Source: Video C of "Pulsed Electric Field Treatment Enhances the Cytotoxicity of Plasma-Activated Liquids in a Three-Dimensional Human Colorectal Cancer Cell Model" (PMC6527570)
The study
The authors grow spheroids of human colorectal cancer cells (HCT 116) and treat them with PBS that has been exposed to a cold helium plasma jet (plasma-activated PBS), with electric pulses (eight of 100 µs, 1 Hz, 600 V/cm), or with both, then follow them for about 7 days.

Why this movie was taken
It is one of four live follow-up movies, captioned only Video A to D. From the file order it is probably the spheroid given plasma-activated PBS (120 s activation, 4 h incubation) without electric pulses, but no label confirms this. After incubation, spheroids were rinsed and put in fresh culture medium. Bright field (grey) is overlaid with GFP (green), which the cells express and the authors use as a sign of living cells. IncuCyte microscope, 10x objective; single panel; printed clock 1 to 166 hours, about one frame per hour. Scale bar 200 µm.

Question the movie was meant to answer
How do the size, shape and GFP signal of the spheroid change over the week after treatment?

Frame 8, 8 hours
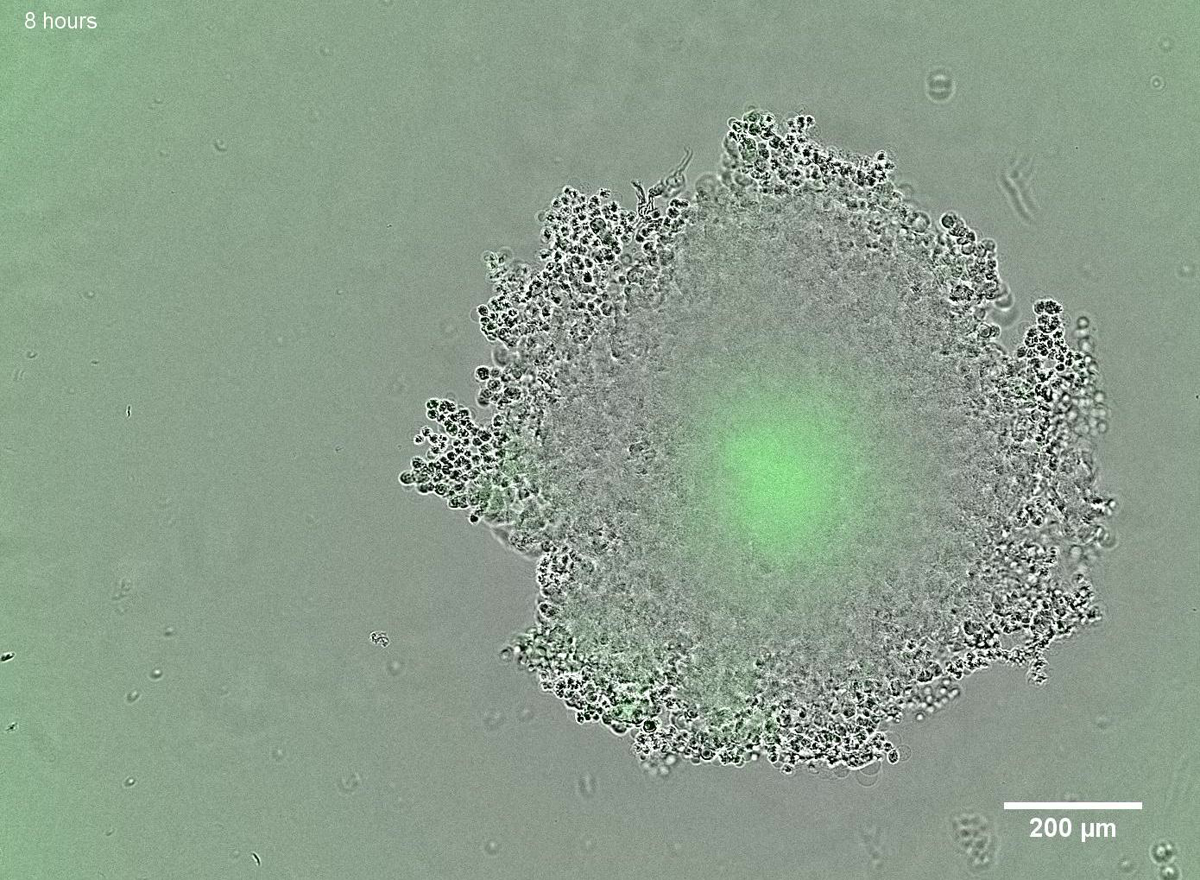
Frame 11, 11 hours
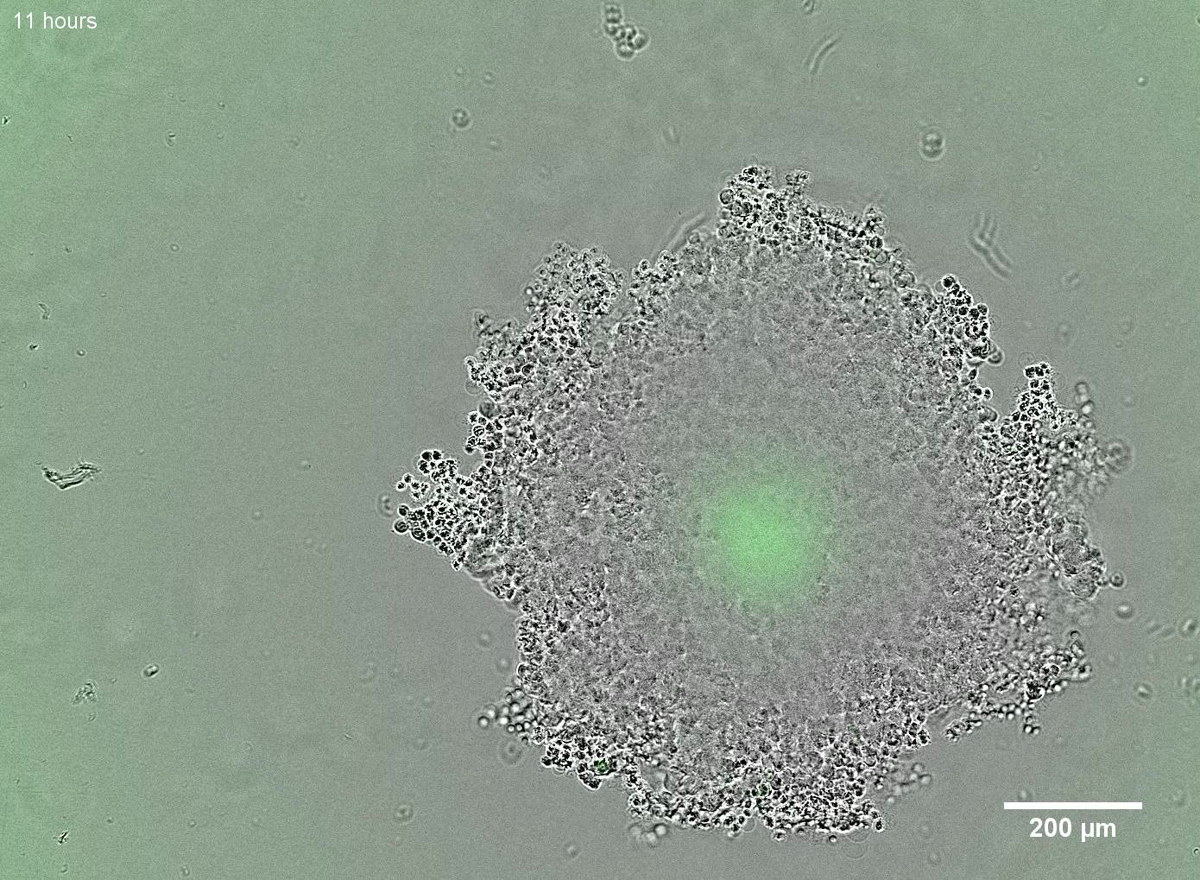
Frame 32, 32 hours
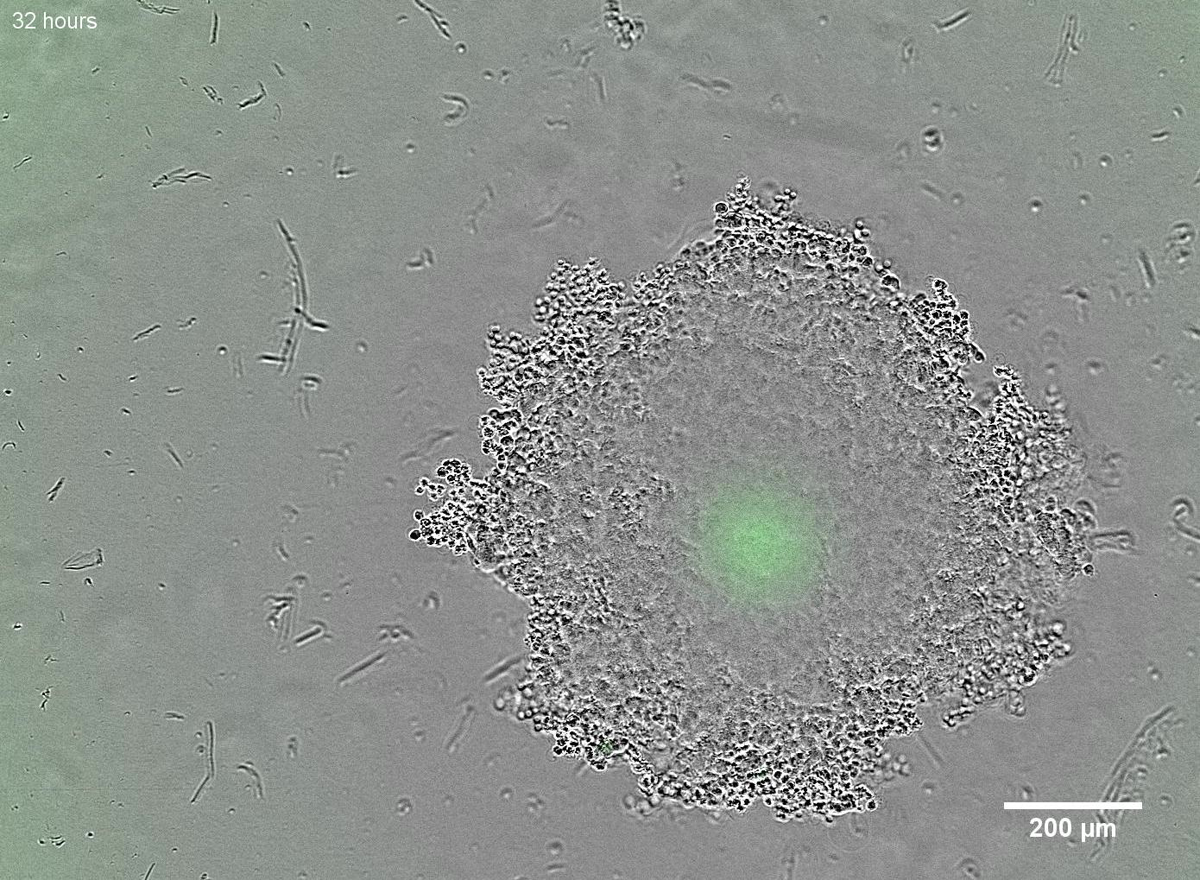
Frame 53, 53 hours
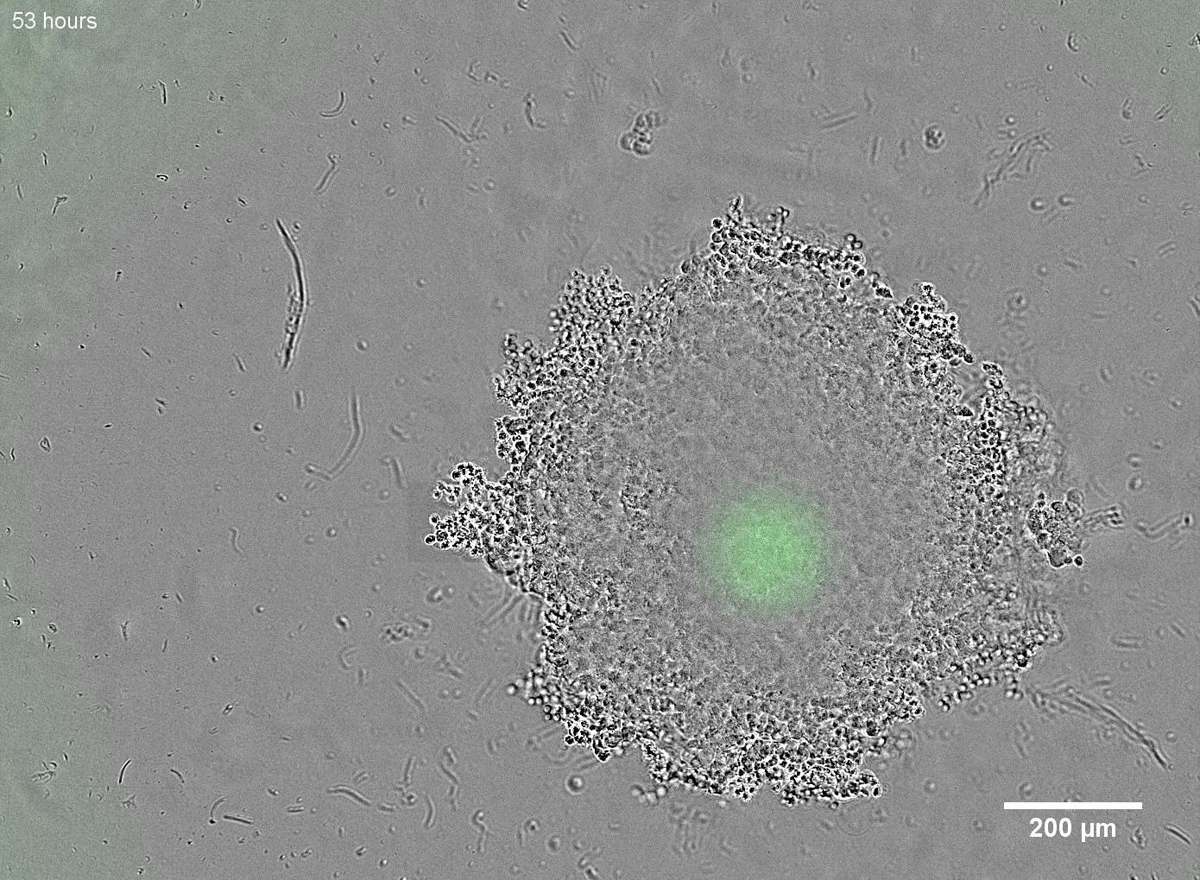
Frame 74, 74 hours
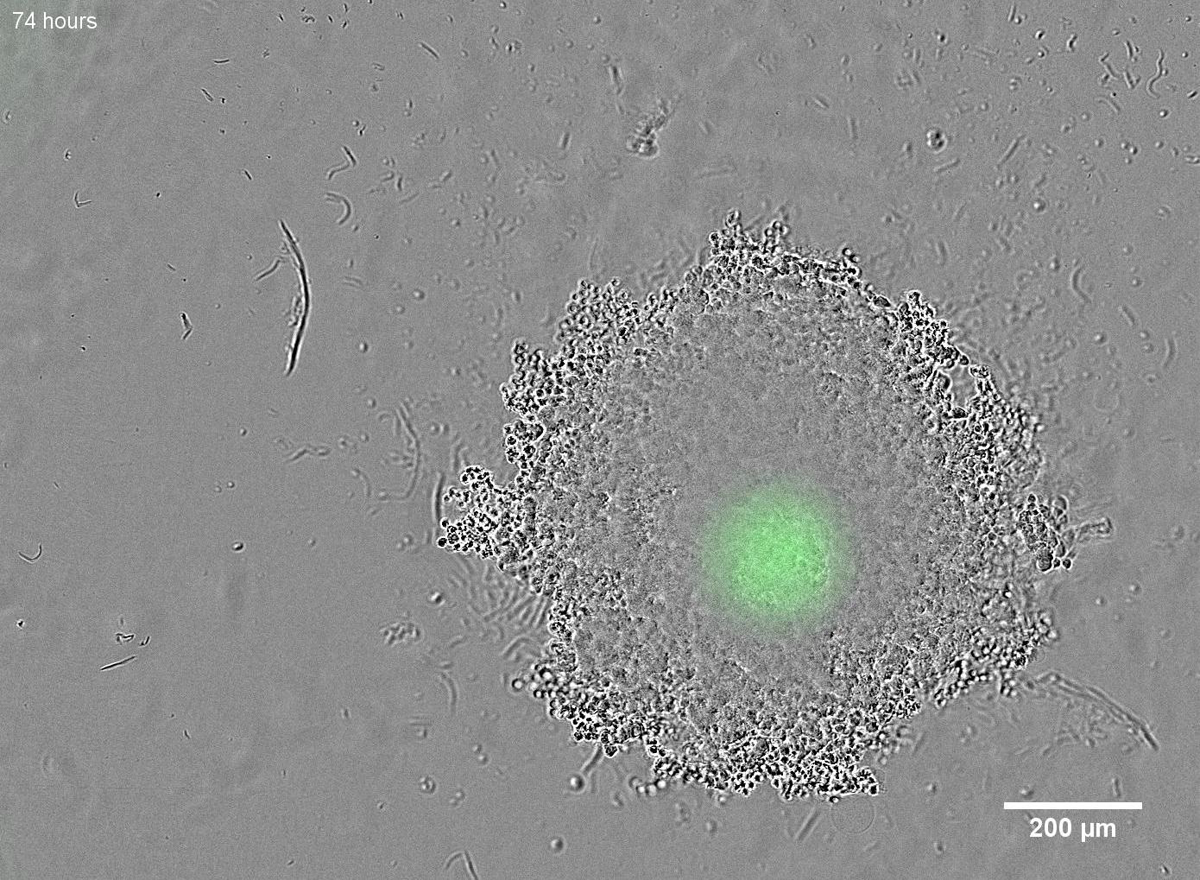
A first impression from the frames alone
Survivors form one compact deep island, only a few percent of the original volume. Seen: after the collapse, durable GFP lies in one rounded glow near the original centre, about 150 µm wide at half peak by 53 h, from a spheroid 545-580 µm wide. Rim patches vanish. If both are spheres, the island is roughly 2% of the starting volume, with about 200 µm of killed tissue around it. Established knowledge: in avascular spheroids this depth is usually hypoxic and quiescent, sometimes necrotic. Inference: survival may follow a depth threshold set by oxidant consumption or by a tolerant hypoxic state, so the cells expected to be least healthy found the new tumour spheroid. The glow is blurred and the mass loosened, so the original depth is approximate.

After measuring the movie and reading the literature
Treated tumour ball survives only at its core
In one spheroid treated with plasma-activated saline, the only cells still visibly glowing after the collapse lie in one central island, roughly 1–3% of the starting volume, which regrows, as the paper's own figures already show.

What is not tested comes first. The movie carries no marker of oxidant, oxygen, cell cycle or death, and only 1 of 1 spheroid with this treatment was filmed, so it cannot show why the centre survives. The supplement identifies it as the spheroid bathed for 4 h in plasma-activated PBS without pulses.

The observation holds. The spheroid starts with a GFP-positive width of about 520–540 µm and spreads into a loose mass almost 1 mm wide. GFP retreats to one rounded glow within 25–40 µm of the centre of the mass, 136 µm wide at half peak by 36–52 h, which later enlarges. Rim patches, 20 spots at 6 h, are down to one by 8 h and gone by 53 h. As spheres, the island is 1–2.7% of the starting volume under about 190–235 µm of killed tissue. The number is rough: the glow is blurred and dim shell cells would fall below the display floor. A sharp GFP-positive ball seen when the debris scatters at 142 h shows the glow was real.

One measurement went against my first reading. Integrated green fell 3.2-fold from 9 to 43 h, which looked like further death. The medium background fell in step, and an offset-proof width stayed at 129–145 µm from 11 to 50 h. I withdraw that point: the island's size is set by about 11 h.

In the three other movies, none a replicate, control and pulse-only spheroids stay GFP-positive, and the combined treatment loses even its centre. Depth-limited killing fits best, mostly through the paper's figures: a death-dye shell around the GFP core, peripheral DNA damage and area loss rising with dose. Against a simple version, 8 of 24 dual-treated spheroids regrew and the highest dose also raised osmolarity. A tolerant hypoxic or quiescent core is not excluded. A core of unhealthy cells is less likely, since the authors infer it was viable at treatment.

The finding is in the source paper. Figs 1, 3 and 4 show the shrinking and regrowing core, and the text says deeper layers are not affected and the core continued to grow. A later paper from the same system reports the same area loss and recovery. What remains is arithmetic on one severe case: GFP area fell to 6–8% here, against a mean loss of 75%.

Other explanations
1. Tolerant hypoxic or quiescent core as the main cause (about 20%). For: quiescent inner cells without necrosis are reported in HCT 116 spheroids of about 400 µm; 8 of 24 dual-treated spheroids regrew. Against: the boundary moves with dose and damage starts at the periphery, though neither is decisive. No oxygen or cycling marker exists in the paper figures opened.
2. Projection artefact, the thick centre fading last (under 5%). For: Video D's centre also fades last. Against: Video C's island persists, grows and appears as a sharp ball at 142 h.
3. Outer survivors migrated inward (under 5%). For: rim patches at 6–8 h. Against: the centre is never dark and rim patches fade in place in hourly frames. Single cells cannot be tracked, so this is not formally excluded.
4. 'Least healthy cells found the new spheroid': weakened. The paper infers a viable core at treatment, a dye-positive core appearing only after 8 days of culture.

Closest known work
PMC6527570 (source, opened): same treatment; surviving core and regrowth shown and interpreted. Left as new: only the rough volume and depth arithmetic for one spheroid.
PMC7140060 (opened by passages; figures not seen): 120 s P-A PBS for 4 h on HCT 116-GFP spheroids of about 500 µm; 55% area loss at day 1 then control-like growth; death-dye uptake plateau at 8 h, which fits the early boundary here. Differs: no volume fraction in passages read.
PMC4761900 (opened by passages): activated medium on HCT 116 spheroids; DNA damage in outermost layers; quiescent inner layers. Differs: medium, not PBS.
PMC10447567 (abstract opening only): biofilm model in which dead biomass neutralises peroxide and protects deeper cells.
PMC2001700 (abstract opening only): drug response by depth in spheroids.

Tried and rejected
Continued death of the core to 43 h: my first report offered the 3.2-fold GFP fall as unremarked; withdrawn, because the fading background explains it. Projection artefact: rejected against Video D. Scattered shell survivors: none detected from 53 h, within the display floor. Inward migration: not seen in hourly frames. Doubling time from width at half peak: unreliable, 21–46 h by window. Fixed-threshold core size: unreliable at the brightness minimum.

